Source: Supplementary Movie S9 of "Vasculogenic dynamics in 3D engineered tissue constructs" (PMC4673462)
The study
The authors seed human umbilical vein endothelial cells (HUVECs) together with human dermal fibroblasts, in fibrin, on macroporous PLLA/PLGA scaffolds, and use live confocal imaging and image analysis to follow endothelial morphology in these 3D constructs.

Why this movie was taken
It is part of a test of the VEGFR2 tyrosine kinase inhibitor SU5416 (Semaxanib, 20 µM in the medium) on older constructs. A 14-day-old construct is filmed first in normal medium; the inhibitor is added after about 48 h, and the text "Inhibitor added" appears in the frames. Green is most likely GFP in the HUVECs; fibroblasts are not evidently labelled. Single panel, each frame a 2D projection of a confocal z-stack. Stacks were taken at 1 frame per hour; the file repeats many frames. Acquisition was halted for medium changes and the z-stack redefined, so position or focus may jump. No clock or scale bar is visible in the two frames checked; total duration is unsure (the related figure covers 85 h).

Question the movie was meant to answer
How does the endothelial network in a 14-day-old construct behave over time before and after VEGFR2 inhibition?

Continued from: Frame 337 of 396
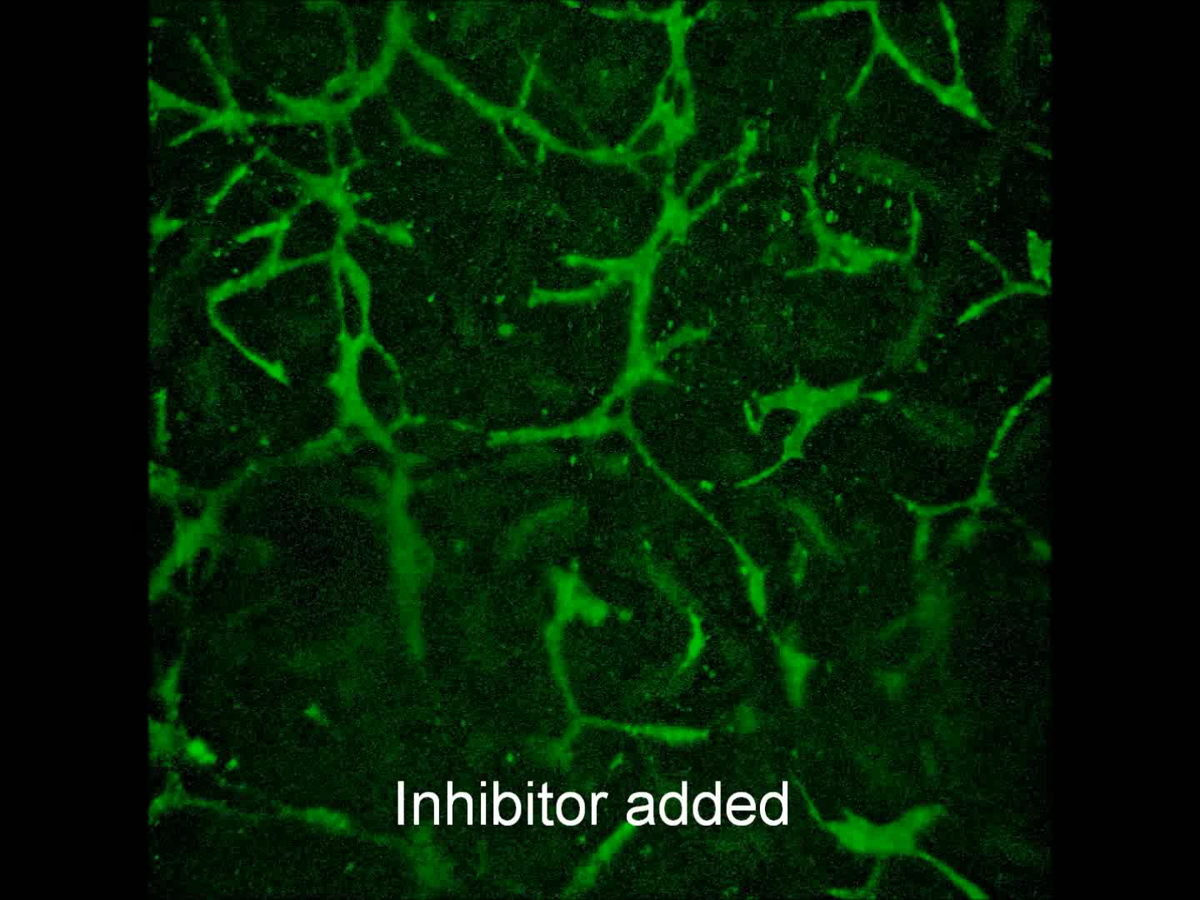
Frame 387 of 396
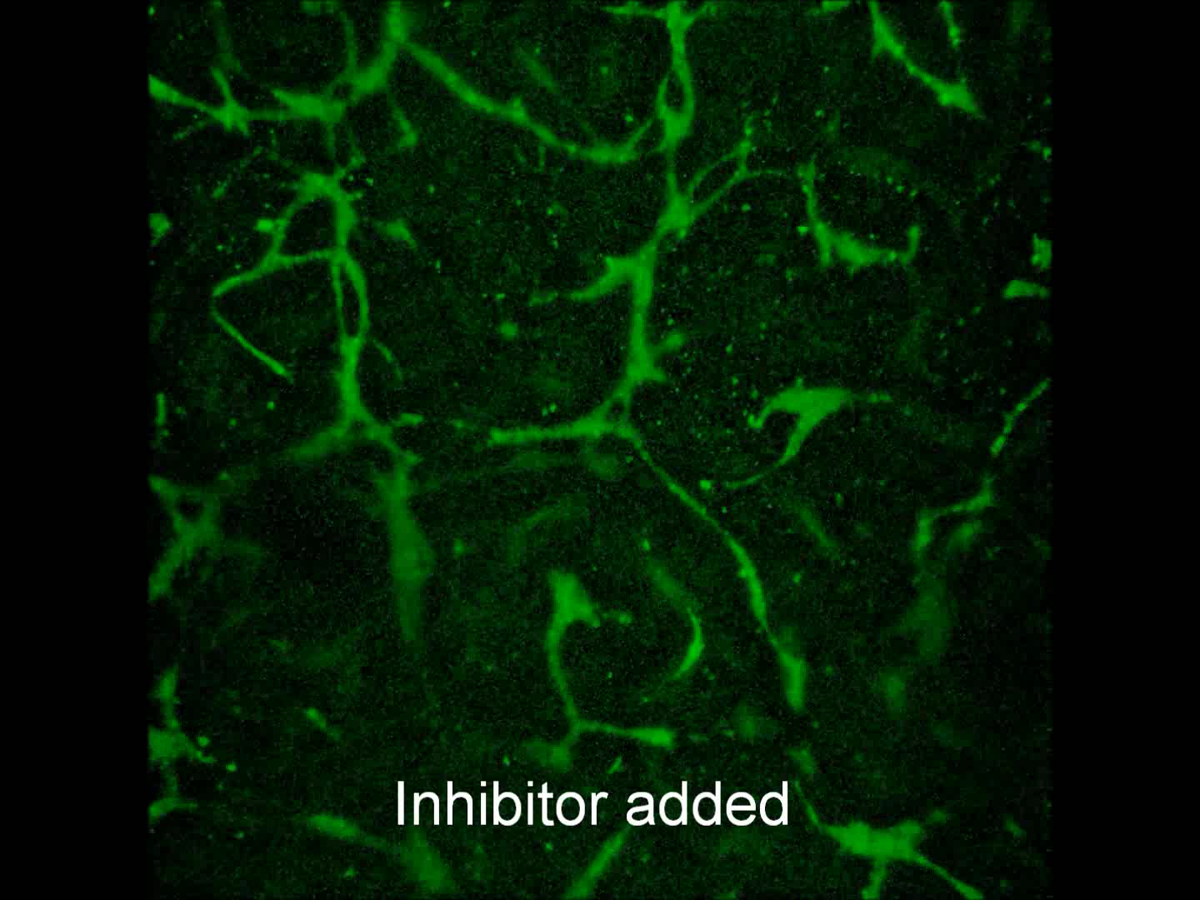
The HUVEC network continues to lose side branches under VEGFR2 inhibition, about a fifth of its visible length again, while its trunks persist. On the left trunk, the cut-off segment dwindled to specks, a spur rounded into a knob and the right side branch became an isolated fragment; the thin arc on the trunk's right came off the bridge below. The central trunk's right spur shrank to a stub, and the cord near the right edge broke into beads. Probably weak protrusion leaves contractility to retract or tear these processes, with apoptosis possible but unproven.

The cells can still move and reconnect. The compact body that had left the star-shaped node reached the lower node of the descending cord about midway and merged with it, roughly 17 stacks after it set out. The cord itself regained a continuous join to that node at about the same time, so its break was brief or only apparent. Late on, the central trunk's upper twigs appear to reach the looped cluster through a fine strand. In developing vessels, regression is driven mainly by endothelial cells migrating away rather than dying in place (PMC4401640), and cells that relocate and merge here would fit that pattern. Residual VEGFR2 activity or other fibroblast-derived factors could support this motility.

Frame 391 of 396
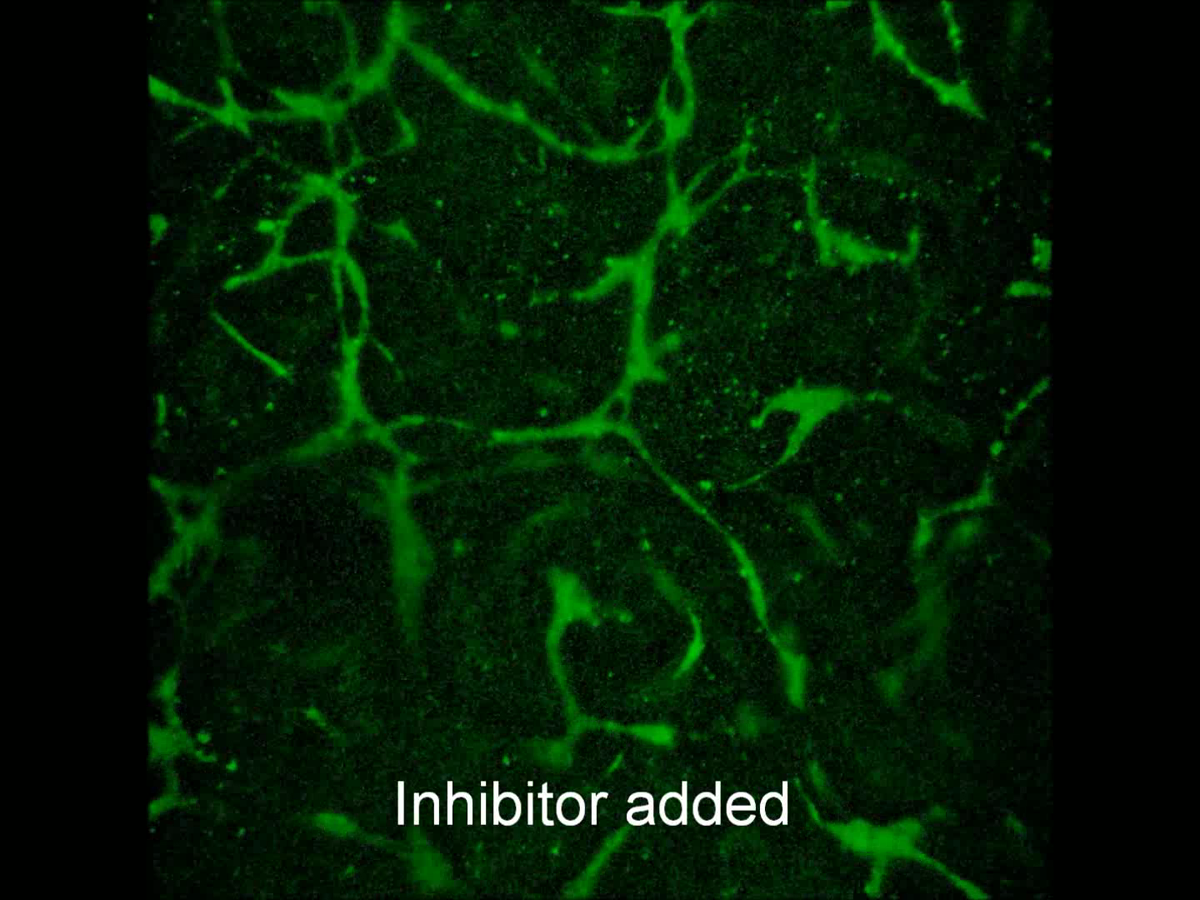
The HUVEC network is still both breaking and joining under VEGFR2 inhibition, with all visible change falling in one step, probably about one hourly stack. The curved branch on the left of the left trunk, already free at its lower end, snapped at its bend. Its upper arm recoiled to a blunt, thickened end, and the lower part was left as an isolated strand. A bend under contractile load is a plausible weak point, and the shortened arm favours tearing and retraction over simple fading.

At the same time, the left and central trunks regained a thin, nearly continuous bridge where a stub and faint gap had been. Endothelial cells can therefore still reach neighbours late in treatment, unless a small focus change has revealed existing strands. The new strand to the looped cluster already looks patchy, so that contact may be failing. Trunks and main nodes persist.

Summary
HUVECs in this fibroblast-supported construct maintain a network by balancing protrusion, contact formation, cell migration and retraction. The file holds 90 distinct stacks, and the inhibitor label appears at the 46th (frame 196), so normal medium covers about 45 h at one stack per hour. In that time trunks and nodes stayed in place while side branches turned over. One cell left the upper-right cord, crossed a gap and merged with the looped cluster's arch (about frames 112 to 190). Visible network length fell about a fifth over this baseline, but only about a tenth in the sharper upper half, so part of the fall is probably focus or fading. After the label it fell by about half in some 40 stacks, in both measures. By frame 237 slender bridges were parting; by 337 most of the cluster's arch had gone; by 391 side arms were stubs or fragments and the right-edge cord was beaded, yet the central and left trunks remained. Bright specks gathered locally but did not exceed their baseline number. VEGFR2 blockade probably lowers Rac, Akt and ERK signalling, so contractility outweighs protrusion and adhesion; some cells may also die. These mechanisms are inferred. Clock times are approximate because acquisition paused for medium changes.

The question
The movie answers mostly. Before inhibition, the 14-day network was stable in its trunks and dynamic at its edges. After inhibition, it regressed steadily and faster, with the change of pace starting close to the label: slender branches went first, then side arms and some longer cords, leaving a simpler, less connected skeleton (frames 237, 337 and 391). Collapse was not complete, and cells still moved and joined. Attribution to VEGFR2 is plausible but not proven. No untreated 14-day construct is shown over the same hours, and ageing, phototoxicity, medium change and off-target kinases could contribute. The paper's companion movie of two constructs side by side helps: labelled-cell area roughly halved in the half given inhibitor and more than doubled in the other, apparently untreated, half. Loss of lumens or function cannot be judged.

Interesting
1. Trunks largely outlast branches. Thick cords may be protected by basement membrane, mature junctions or pericyte-like fibroblasts. The pattern is fairly certain, its cause is not, and the once-thick bridge between left and central trunks did part. Staining for collagen IV, VE-cadherin and αSMA before treatment could test whether coverage predicts survival.

2. Cells still relocate under inhibitor. A compact body, probably endothelial, left the star-shaped node (about frame 279), crossed the gap and merged with the lower node of the descending cord (about frame 363), some 17 stacks later. In developing vessels, regression is driven mainly by cell migration, not death (PMC4401640), so some of the pruning here may be relocation. Confidence in the movement is good, in the cell's identity moderate. Nuclear labelling with a caspase reporter would separate relocation from death; phospho-VEGFR2 assays and combined FGFR or MET blockade would show what drives it.

3. Diffuse, elongated patches appear between cords within a few stacks of the label (about frames 210 to 219), peak near frame 250 and fade by 337. They probably report inhibitor fluorescence held in fibroblasts or matrix: in the companion movie the background rises about threefold only in the half given inhibitor, then declines. Confidence is moderate. If right, drug level may fall during the movie; spectral imaging of treated, GFP-free fibroblast constructs would test it.

